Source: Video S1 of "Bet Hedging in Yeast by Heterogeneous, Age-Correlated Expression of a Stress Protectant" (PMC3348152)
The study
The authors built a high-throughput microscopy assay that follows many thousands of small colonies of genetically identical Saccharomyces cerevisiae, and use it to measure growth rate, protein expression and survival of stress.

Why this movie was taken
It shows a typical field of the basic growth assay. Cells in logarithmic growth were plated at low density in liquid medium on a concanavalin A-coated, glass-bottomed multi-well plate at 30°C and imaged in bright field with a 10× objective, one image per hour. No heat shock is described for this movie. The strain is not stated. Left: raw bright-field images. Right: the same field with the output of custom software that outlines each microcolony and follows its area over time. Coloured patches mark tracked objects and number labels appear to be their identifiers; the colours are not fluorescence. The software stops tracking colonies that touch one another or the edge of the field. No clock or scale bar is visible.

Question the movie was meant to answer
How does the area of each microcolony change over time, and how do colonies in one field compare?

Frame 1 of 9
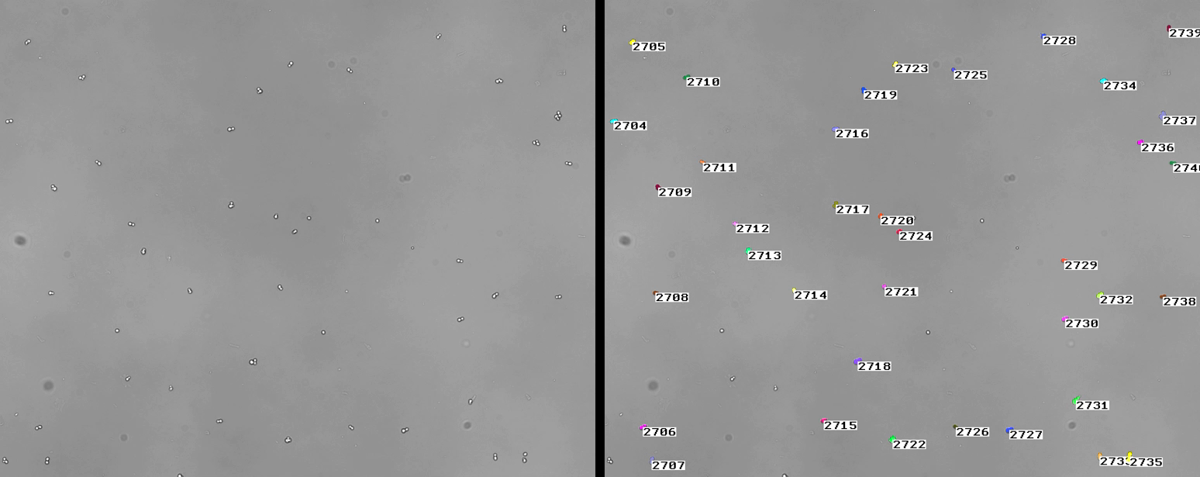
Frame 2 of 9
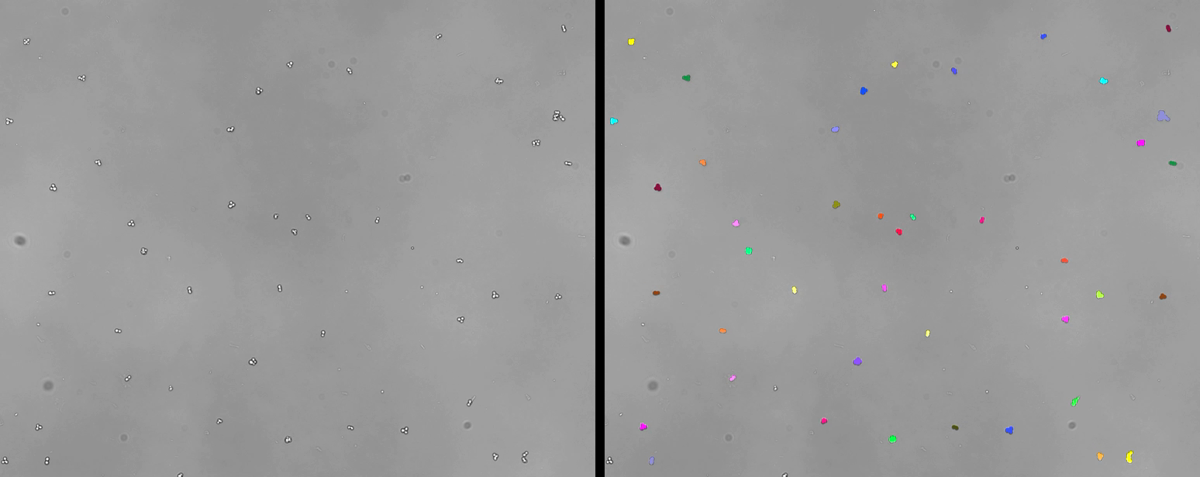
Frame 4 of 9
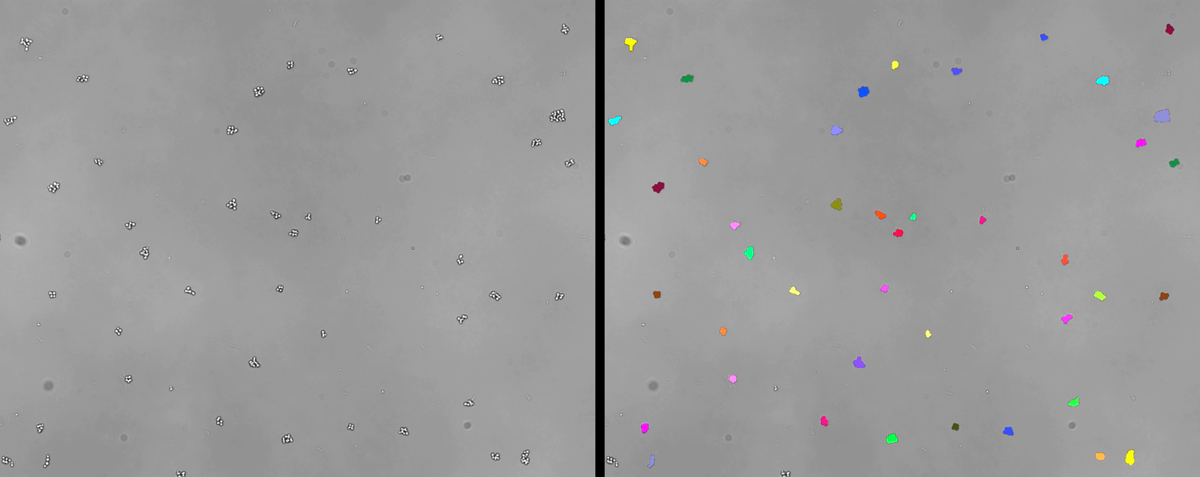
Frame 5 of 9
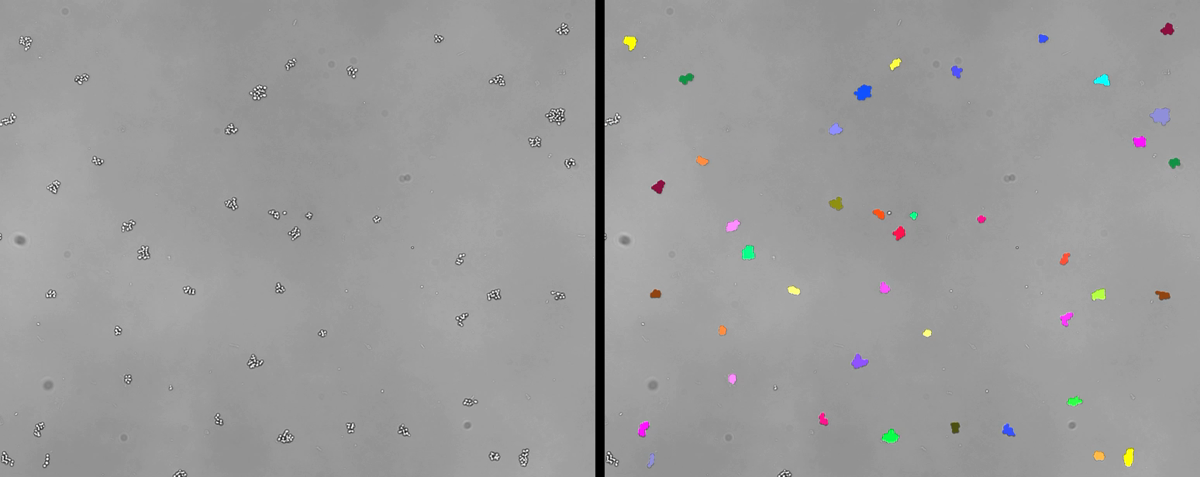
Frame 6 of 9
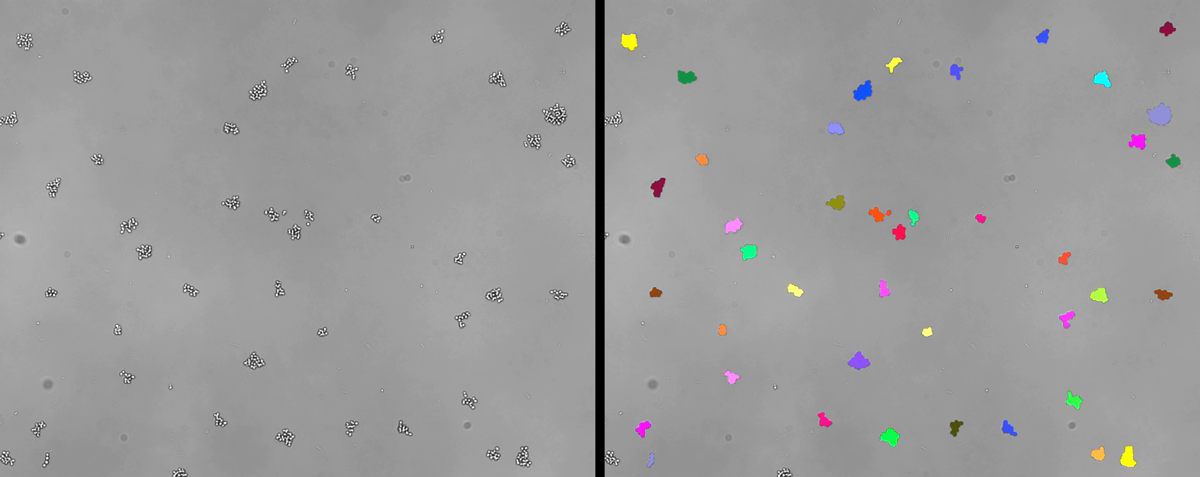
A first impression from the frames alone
A whole lineage stops together at four cells after one round of budding. The frames show a doublet that changes little at first. Each of its two cells then adds one daughter, making a row of four by frames 5-6. The daughters fill out, and no further bud is visible through frame 9 while the neighbours multiply more than tenfold. No cells are lost, so detachment does not explain the halt. It is inferred that four cells stopping after one division share an inherited cause rather than four independent accidents. A founder could have lost an essential component, such as functional mitochondria, a chromosome or a gene product, and completed one more division on the remaining stock before it ran out. Slow cycling, arrest and death cannot be told apart here.

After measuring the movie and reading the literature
A yeast family that stalls at four cells
One of 41 followed yeast colonies in a field waited, put out two buds within the same hour, and then stayed at four cell bodies for about five hours while the other 40 kept growing; why it stopped was not tested.

The cause of this halt is untested: the movie carries no marker of viability, DNA, mitochondria or Tsl1, and it stops after nine hourly frames. What is seen is one clone in 41.

Clone 2707, near the lower-left corner, starts as two touching cells that swell by about a sixth over two hours without budding. Between frames 3 and 4 each puts out one new body on its outer side. These fill out by about frame 6, and the row of four then stays as it is to frame 9. Late area change is 0.015-0.022 per hour, within the 0.002-0.034 given by static background marks. None of the other 40 clones tracked to at least frame 7 halts, and the 33 tracked to the end grow at 0.33-0.44 per hour over frames 5-9. Raw images show no lost cells, repeated frames or tracking failure. The observation stands, with four bodies present by frame 4 rather than 5-6.

The founders are probably a mother and her latest daughter (inference), so four independent accidents is not the right alternative. A shared state need not be loss of a gene, chromosome or mitochondria. A pause, a checkpoint arrest in which the four bodies are two large-budded cells, and death would look alike at this magnification; neck profiles did not decide it. Loss of mitochondrial DNA fits poorly, because such cells grow slowly in this assay.

The other movies give limited help. None of four repeats the pattern. One doublet in Video S4 shows no obvious division for five hours and later forms a colony, though after heat shock. Against a simple shared pause, S3 shows fast progeny beside slow cells, and the slow clones in S2 and S5 keep adding cells.

The source paper very probably points at this clone: its legend asks viewers to notice an extremely slow-growing purple colony at the lower left. It places such colonies in a broad, heritable range of growth rates, and Fig S5 shows several percent near zero rate even in the control. What is left is the step-and-plateau shape of one trace. The paper's check, r above 0.9, is narrowly met on my raw areas (0.904-0.910) but not on the coloured mask (0.862), so I make no claim that the check hides halts.

Several assay supplements (S2-S4, S6) stayed unopened because the call budget ran out. I judge this a real, already flagged event of low novelty and unknown cause. Counting plateau-shaped traces in the authors' data, with a nuclear and a viability marker, would settle it.

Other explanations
1) Checkpoint arrest with two large-budded cells, so two undivided cells rather than four (about 20%). For: two pairs budding together, then frozen; arrest of 12-15 h after one unrepaired break is known (PMC11630823, abstract only). Against: spontaneous long damage arrest is rare (PMC6241136, a check: persisters ~0.1%, under a quarter arrested >5 h); the necks of the outer pairs deepen after frame 4 (-28/-29 to -37/-73), compatible with separation. Needed test, not possible here: nuclear stain. 
2) Death or injury with one residual round (about 20%). Normal brightness and outline to frame 9 argue against lysis, not against death. Needed test: viability dye. 
3) Inherited loss of an essential component and run-out of stock, the first reader's idea (about 10%). A shared stop after one more round fits. Against: nothing here separates it from 1 or 2; the paper quotes a fitness-altering mutation rate of only 1.37e-4. rho0 petites grow slowly in this assay rather than halt, so petite formation alone does not predict a stop unless the strain is petite-negative; the strain is unstated. Needed test: recovery and plating. 
4) Artefact: lost daughters, focus, tracking, repeated frames (under 5%), tested in raw images and not found. 
Very slow cycling with the next bud due after frame 9 is not separable from the best guess.

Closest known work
Nearest, opened: PMC3348152 (source), which names very probably the same clone as extremely slow-growing. Left as new: only that this one clone's time course is a step and plateau. 
PMC6241136 (opened, passages): same assay; slow tail tied to cAMP/PKA-Msn2/4, separates petites and DNA damage, cites spontaneous persisters with arrest >5 h; no lineage-wide stop at four in the passages read. 
PMC6366901 (opened, passages): slow wild-type fraction linked to respiration deficiency and low mtDNA; slow growth, with grow-then-stop mentioned only under fluconazole. 
PMC3188538 (opened, passages): mutator spores arrest after 6-7 divisions; same shape of lineage extinction but in strong mutators. 
Abstract only: PMC4557116 (slow cells, DNA damage response), PMC11630823 (prolonged arrest after one break), PMC7876269 (protein level and microcolony growth).

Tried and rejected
Detached daughters, focus loss, drift, repeated frames, segmentation error: none explains the plateau. Neck-depth profiles to decide four cells versus two large-budded cells: inconclusive. Search for other halted tracked clones: 0 of 40. The idea that a step-then-plateau passes the paper's linearity filter: holds on raw area (r 0.904-0.910), fails on the coloured mask (r 0.862), so dropped as a general claim. Automated tracking in S2, S4, S5 and bright-area measurement in S3 returned no output; S2 was redone in a check, S3-S5 stay by eye. Literature searches (titles and abstracts only) gave no wild-type lineage-wide stop at four cells.

